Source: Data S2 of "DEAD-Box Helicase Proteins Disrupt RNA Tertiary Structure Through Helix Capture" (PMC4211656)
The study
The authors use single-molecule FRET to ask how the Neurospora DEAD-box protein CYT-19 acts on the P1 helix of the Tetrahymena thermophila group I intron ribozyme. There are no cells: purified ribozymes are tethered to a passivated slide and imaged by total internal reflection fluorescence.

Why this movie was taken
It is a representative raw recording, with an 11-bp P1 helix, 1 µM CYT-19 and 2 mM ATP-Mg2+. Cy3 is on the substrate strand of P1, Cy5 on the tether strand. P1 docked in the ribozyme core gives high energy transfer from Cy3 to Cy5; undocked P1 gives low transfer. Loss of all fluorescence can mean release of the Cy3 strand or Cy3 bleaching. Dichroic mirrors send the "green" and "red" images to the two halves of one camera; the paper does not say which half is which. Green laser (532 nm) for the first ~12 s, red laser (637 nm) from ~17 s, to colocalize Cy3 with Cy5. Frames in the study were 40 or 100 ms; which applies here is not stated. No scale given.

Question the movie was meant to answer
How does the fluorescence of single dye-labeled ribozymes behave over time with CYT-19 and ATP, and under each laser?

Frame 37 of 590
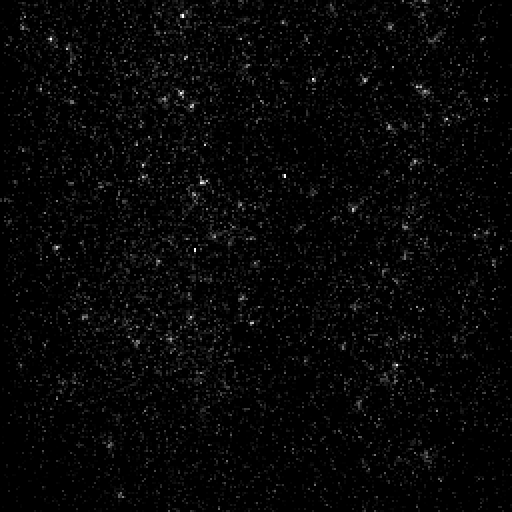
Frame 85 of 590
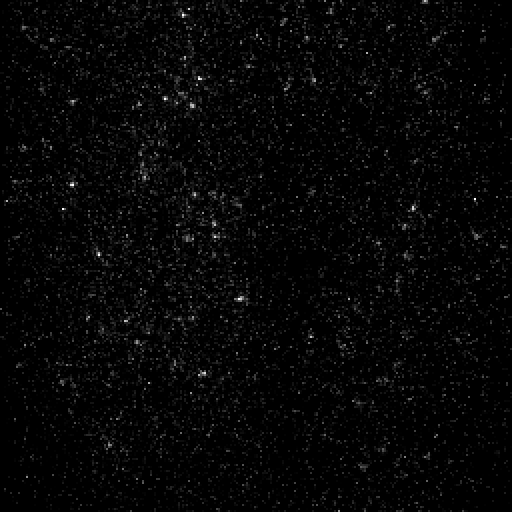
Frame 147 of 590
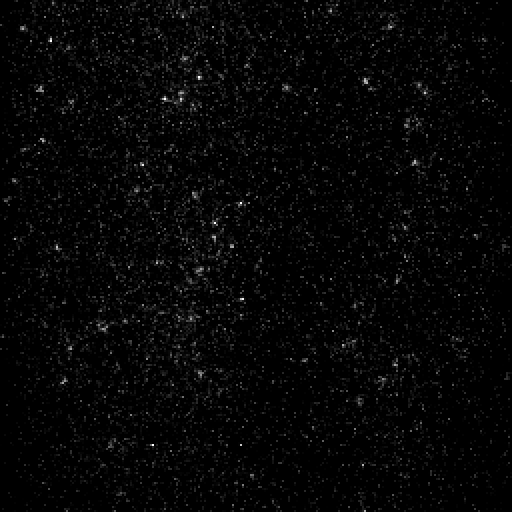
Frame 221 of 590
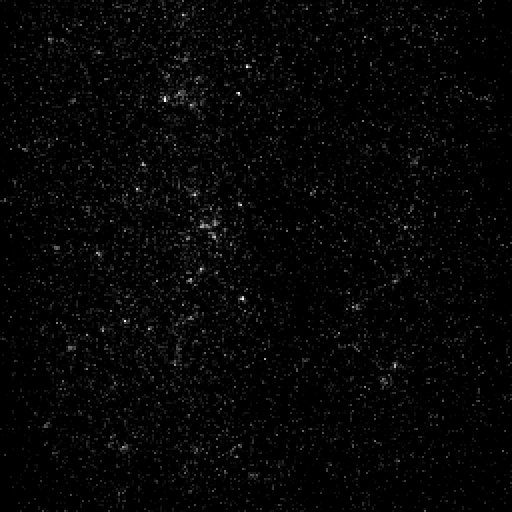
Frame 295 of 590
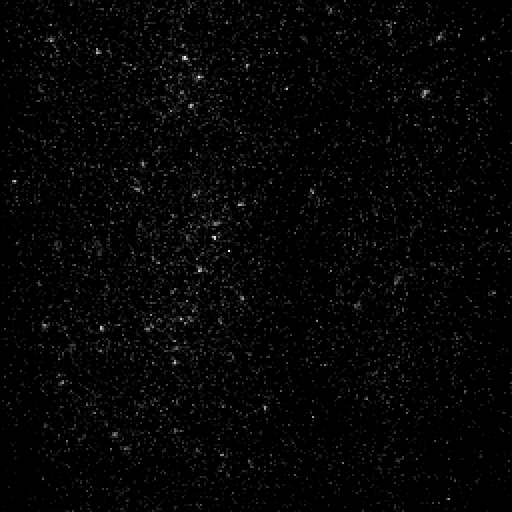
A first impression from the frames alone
Long weak-transfer state that returns to high transfer. The notes record bright Cy3 with weak but steady acceptor light (apparent transfer about 0.23) for about 9.6 s at an assumed 40 ms per frame. Cy3 then fell and the acceptor rose within about two frames, and high transfer lasted to the end of the interval. Permanent Cy5 bleaching cannot reverse. Inference: P1 undocked, kept its Cy3 strand for seconds in CYT-19 and ATP, then redocked. If so, exposure of P1 does not lead quickly to release in every molecule, perhaps because CYT-19 binds without completing unwinding. A long Cy5 dark state with leak, or light from the neighbour, is the main alternative.

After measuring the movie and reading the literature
A ribozyme helix that apparently undocks, then redocks
One labelled ribozyme (1 of 18 measured pairs) goes from high to low energy transfer for about ten seconds and back to high, which fits the helix capture and redocking the source paper already reports, but a temporary dimming of its acceptor dye explains the trace almost as well.

Two tests would decide what this event means, and neither can be run: red excitation during the low period, and the same recording without CYT-19 or ATP. The test that could be run, the amount of acceptor light, went against the undocking reading.

The event itself is real, in 1 of 18 measured pairs. Left is Cy3 and right is Cy5. The molecule is in high transfer for frames 1-36, low for 37-276 and high from 277 until the green light ends. The return takes one frame, is opposite in the two colours, occurs at the same position, and comes without drift, a global step or a change in the neighbour. The low state lasts 240 frames, about 9.6 s.

The first report needs three corrections. The molecule was docked before the low state as well as after. The transfer of 0.23 was not steady: neighbour light inflated it, and it fell to 0.11-0.13 when the neighbour went out. The two high states are not equally bright, and a third dye is probably present, so the site is not a clean single pair.

Undocking followed by redocking remains the leading reading, narrowly. The paper gives a slow undocked lifetime of 4.0 s at this condition, which predicts about 0.9 dwells this long in the docked time measured, and one was seen. But transfer above leak is only 0.04-0.06. The paper's undocked value of 0.2 would give more than twice the acceptor light measured, and an injected signal of that size was recovered. The movie also shows 2 returning low states where about 11 of 18 frames or longer would be expected, though on selected pairs.

A temporary dark Cy5 is nearly as likely. Of the 18 pairs, 17 end low or dark, and 13 of those have little or no Cy5 under red, so most drops here look like dye loss. Similar reversible changes occur in Cy3/Cy5 DNA without a helicase. Against it, none of 166 Cy5 spots under red had a returning dark period above 44 frames, but over a shorter window and with a different laser.

Any role of CYT-19 in this molecule is untested; some protein-free ribozymes also stay undocked for seconds.

The biology proposed is already published in the source paper: the text says long undocked complexes unwind or redock, Figures 1B and S5 show such traces, Figure S4 plots redocking lifetimes to about 9 s and Table S2 gives the fractions. This movie adds at most one further example.

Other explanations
1. Reversible Cy5 dark state with P1 docked: about 42%.
For: near-zero transfer in the low state. Of 18 pairs, 17 end low or dark rather than high; 13 of these have little or no Cy5 under red (126 counts or less), so dye loss is the common cause of a drop here; 4 keep some red light, 235-452 counts, possibly from neighbours. PMC4027219 finds reversible FRET changes in 5.8% of externally labelled Cy3/Cy5 DNA duplexes without helicase in Trolox and glucose oxidase, which its authors assign to DNA breathing.
Against: 0 of 166 isolated Cy5 spots under red showed a returning dark period longer than 44 frames. But the window was 216 frames, shorter than this event, and the laser was different, so this is not a clean test.

2. Long undocking without CYT-19 (heterogeneous or misfolded ribozyme): about 10%, inside the 50% for undocking. Protein-free data: 8% amplitude at 4.3 s, and long dwells in Figure S2.

3. Neighbour or third-dye light causing the whole event: under 5%. It explains the early excess, perhaps the brighter first high state, not the donor step or the return.

4. Two ribozymes at one spot, or exchange of the Cy3 strand: under 5%. Not excluded by the unequal high states.

5. Drift or laser step: rejected. Display clipping (77% of pixels at zero) affects faint light, but the injected signal was still detected.

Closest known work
PMC4211656 (source, opened): nearest. Same RNA, protein, nucleotide and readout; long undocking followed by redocking is one of its results. What is left as new: nothing, beyond one possible further example.
PMC4211674 (opened): synopsis of the same paper.
PMC4027219 (passages read): Cy3/Cy5 DNA, Trolox and glucose oxidase, no helicase. Same: reversible acceptor drops, recovering within seconds. Different: DNA, and assigned by its authors to breathing. It shows that such a trace alone does not identify a helicase event.
PMC7948464 (not opened, search result only): ATP use by CYT-19, ensemble.

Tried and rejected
Displacement histograms and a single shift did not register the halves; the affine map did. Two scripts failed on coding errors and were rerun.

Rejected as cause: neighbour-driven return, drift, global laser step.

Tried, did not decide: acceptor light against donor-only molecules, direct excitation, injected signal and a three-dye fit. All put transfer near zero, against the undocking reading, but a few low states at other sites with some red light, (52,98), (77,199) and (323,112), are also near leak.

As a visible case, (382,62) holds acceptor about half of donor for about 180 frames before dropping, so moderate transfer can be seen in this movie, although its acceptor lies 2.8 px from the prediction. Red blinking statistics are distorted by field-wide dips near frames 395 and 435.

